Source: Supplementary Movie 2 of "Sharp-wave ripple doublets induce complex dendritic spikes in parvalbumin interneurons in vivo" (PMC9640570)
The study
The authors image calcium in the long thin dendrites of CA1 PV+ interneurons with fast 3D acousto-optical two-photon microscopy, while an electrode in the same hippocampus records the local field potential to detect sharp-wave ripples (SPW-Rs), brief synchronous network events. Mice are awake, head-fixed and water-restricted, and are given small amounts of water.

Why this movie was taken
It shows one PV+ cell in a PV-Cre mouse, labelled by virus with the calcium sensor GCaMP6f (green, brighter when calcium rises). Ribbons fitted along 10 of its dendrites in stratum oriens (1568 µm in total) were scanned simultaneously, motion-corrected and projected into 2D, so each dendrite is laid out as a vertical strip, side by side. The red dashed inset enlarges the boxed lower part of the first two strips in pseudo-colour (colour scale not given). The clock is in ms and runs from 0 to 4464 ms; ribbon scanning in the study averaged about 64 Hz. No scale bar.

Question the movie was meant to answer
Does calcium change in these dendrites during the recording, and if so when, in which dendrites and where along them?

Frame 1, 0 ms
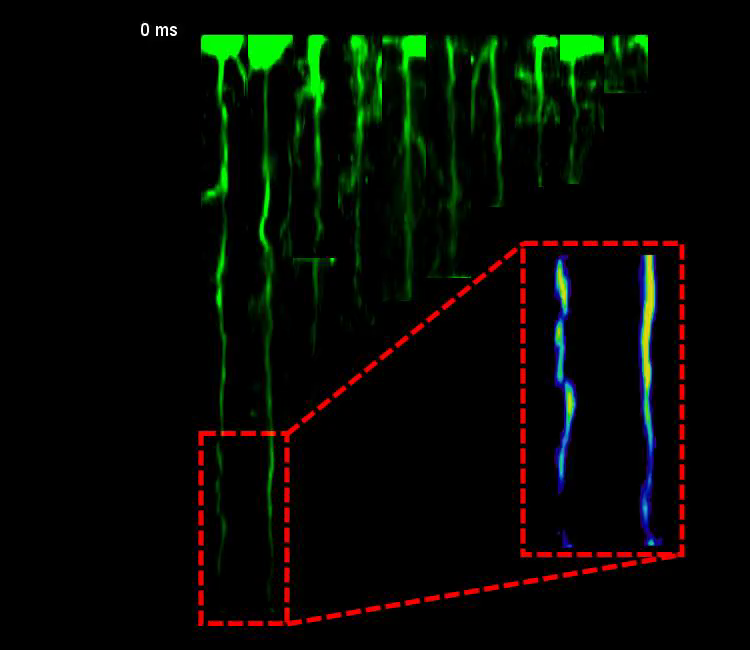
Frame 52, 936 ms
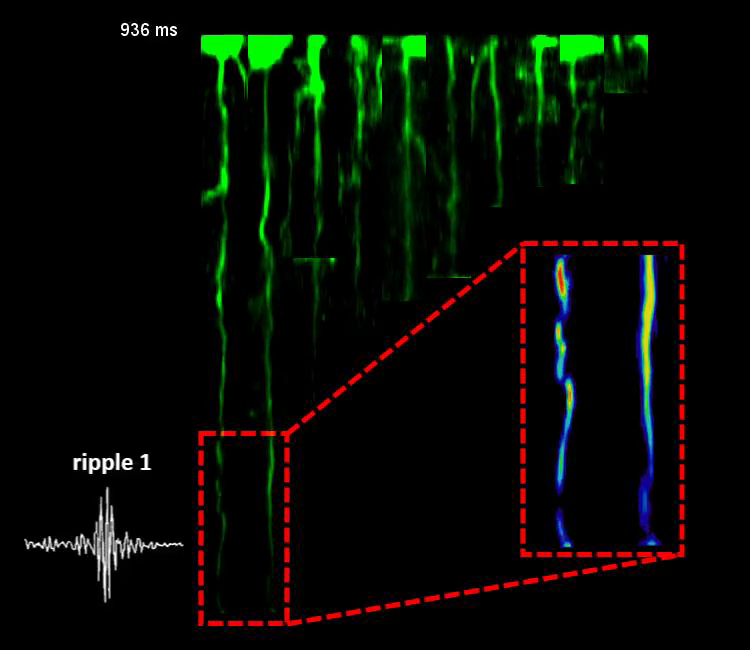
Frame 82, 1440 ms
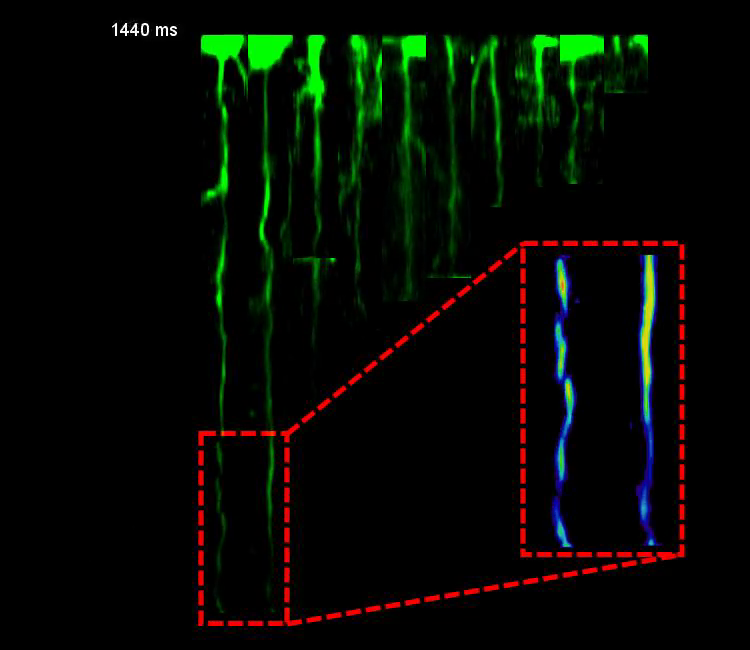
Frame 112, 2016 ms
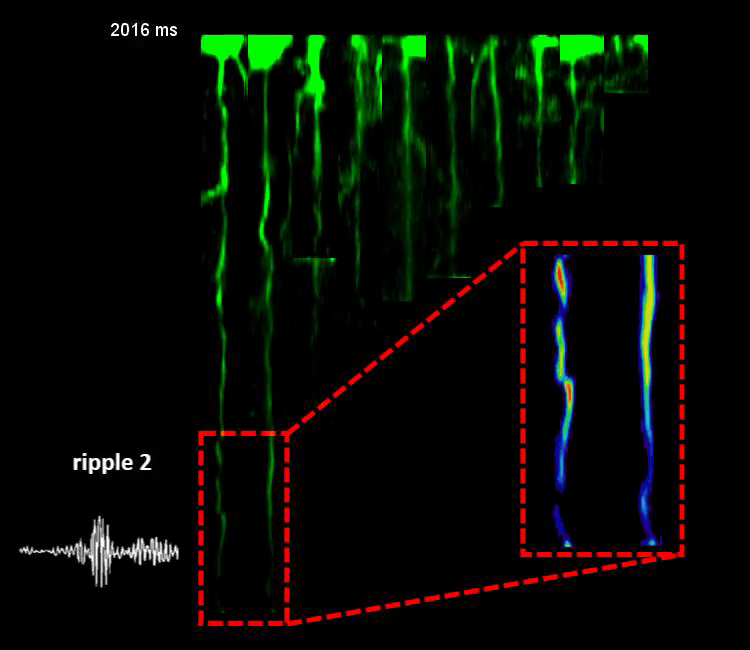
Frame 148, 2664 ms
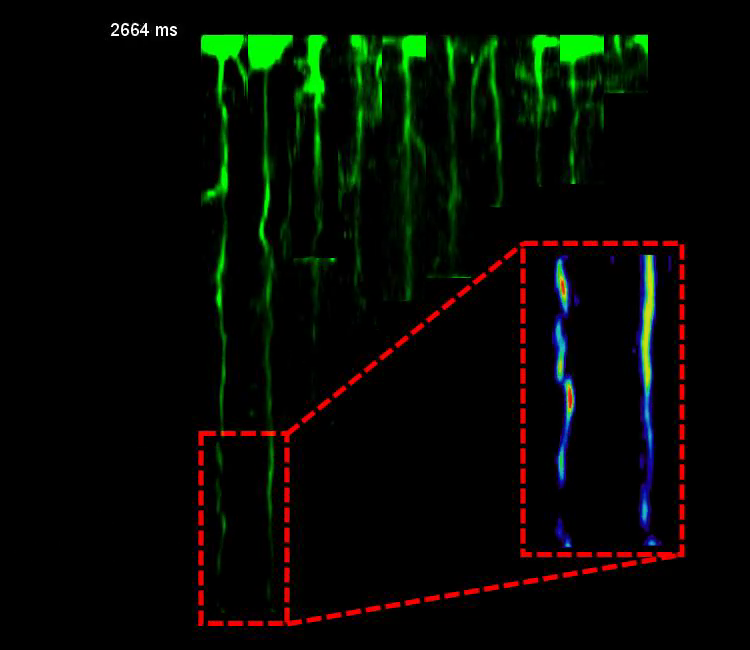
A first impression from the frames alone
The distal segment of one dendrite has calcium transients around both marked ripples, and its neighbour does not join. Seen: the segment rises to about 1.8 times its quiet level around ripple 1 and about three times around ripple 2, while the second dendrite's distal part stays within flicker or dims. Established: back-propagating spikes weaken along these dendrites, and ripples synchronise pyramidal-cell input. Inference: calcium probably enters locally, through clustered input with or without a regenerative dendritic event. The study was designed to look for such events, so this is the expected type of result, and it rests on two events in one cell.

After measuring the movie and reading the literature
One dendrite tip lights up at ripples
The far end of one nerve-cell branch brightens at both marked brain ripples (2 of 2, in one cell) while the next branch does not, as the paper itself reports, but the nearer part of that same branch in this movie is a 1.3-second clip played over and over, so the movie cannot show how far along the branch the signal reached.

The first reader's observation holds for 2 of 2 marked ripples in one dendrite of one cell. In the distal, boxed part of dendrite 1, fluorescence rises to about 1.6-1.7 times its quiet level at ripple 1 and 2.8-2.9 times at ripple 2. There is no comparable excursion elsewhere in the 4.5 s, and the true label position ranks first among 124 shifts. In the same stretch of dendrite 2, 0 of 17 row bins respond. The four passes in the file are replays.

Several measurements limit this. Event 1 involves only 7 of 16 bins, event 2 13 of 16. The rise crosses threshold one sampled frame before each label, probably because the display is smoothed in time. The dark end is clipped, so the multiples are display values. The distal strip's centre shifts by 0.2-0.33 pixel, small but not zero. There is no reference dye, so movement in depth is untested.

The interpretation, local calcium entry into one branch, is partly supported. The comparison between dendrites is sound for 7 non-repeating neighbour strips, none of which rises. The comparison along dendrite 1 is not. Everything above the red box in that strip is a 1296 ms clip played repeatedly, with jumps at 1296, 2592 and 3888 ms. Its repeats agree as closely as the file's own replays, 1.51 against 1.51-1.66 grey levels; unmatched frames differ by 3.78. Strips 5 and 6 also repeat. The repetition ends at the top edge of the box, where the activity begins. The reason is unknown; short clips looping during video assembly would suffice (inference). These strips cannot serve as silent controls, and the sharp boundary is a join, not a biological threshold.

The figures settle much of the rest. Fig. 1i shows only dendrite 1 responding. Fig. 2b shows its first ten regions flat and responses growing toward the tip. Regions 13 and 14, which by proportion lie above the box, respond at ripple 2, and Supplementary Fig. 4a puts the rise near 165-190 µm. So the event really reaches somewhat nearer the soma than the movie shows. Back-propagating spikes have the opposite gradient, though the authors do not exclude them.

Seen: two local brightenings. Untested here: clustered input and regenerative spiking, which rest on the paper's other experiments. The finding is the paper's own headline example, stated in the movie description. What is left is a caution: use the figures or source data, not this movie, to judge spatial extent. I found no mention of the repeats in the text searched.

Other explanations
1. The event extends nearer the soma than shown, hidden by the repeated clip. Likely, 0.8: Fig. 2b regions #13-14, by proportion above the box (box starts at #15), respond at ripple 2, and in Supp. Fig. 4a this dendrite's average rises from about 165 µm to about 0.7 ΔF/F near 190 µm, while the box starts at about 200 µm by proportion (inference). Movie rows 360-430 show nothing because they are repeats. Full global activation: unlikely, 0.05, since #1-10 are flat.
2. Movement or focus change of the thin tip. For: centroid shifts of 0.2-0.33 px and slow drift in other strips. Against: multi-fold change, different spatial patterns, 0 of 17 bins in distal d2. z-movement not excluded. About 0.07.
3. Back-propagating action potentials as main cause. Against: published bAP profile peaks proximally and fades distally. The authors cannot exclude bAPs during dSpikes. About 0.05.
4. Chance timing. Shift test 0.008, but from a chosen 4.5 s record; 27.6% of ripples gave a dSpike in the study, so 2 of 2 is not a rate.
5. The sharp upper limit at the red box as a biological threshold: rejected for this movie; it coincides with the join.

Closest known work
PMC9640570 (source, opened): nearest; same cell, events and conclusion. What is left as new: nothing biological; only the observation that 3 of 10 strips in the movie contain repeated clips, which is a presentation artefact.
PMC6839945 (passages opened): NMDA-receptor-dependent supralinear integration in stratum oriens dendrites of CA1 PV+ cells; says PV+ dendrites generally do not support regenerative events, citing Chiovini 2014 as an exception. Slice, not ripples in vivo.
PMC6297674 (passages opened): supralinear, site-variable calcium in CA1 fast-spiking dendrites in slice. Not ripples in vivo.
PMC11785373: abstract opening only. Chiovini et al. 2014, Neuron: not opened; known through citations in checks.
The search for a published correction returned none; not exhaustive.

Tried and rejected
Counting four passes as repeats: replays. Small rises in proximal d1 near 1000 and 2300 ms (1.04-1.07x) as weak ripple responses: they recur near 3600 ms; band means at ripple 2 match the same phase of other passes within 1%. Breathing or licking as cause of the periodicity: abrupt resets, different periods in d1, d5, d6, codec-level match. Event 2 as a copy of event 1: patterns differ. Simultaneity from shared flicker: uninformative; proximal and distal d1 did correlate 0.41 overall after high-pass (0.12 in the first pass), which I put down to the clip's phase falling near both ripples, not to shared signal.

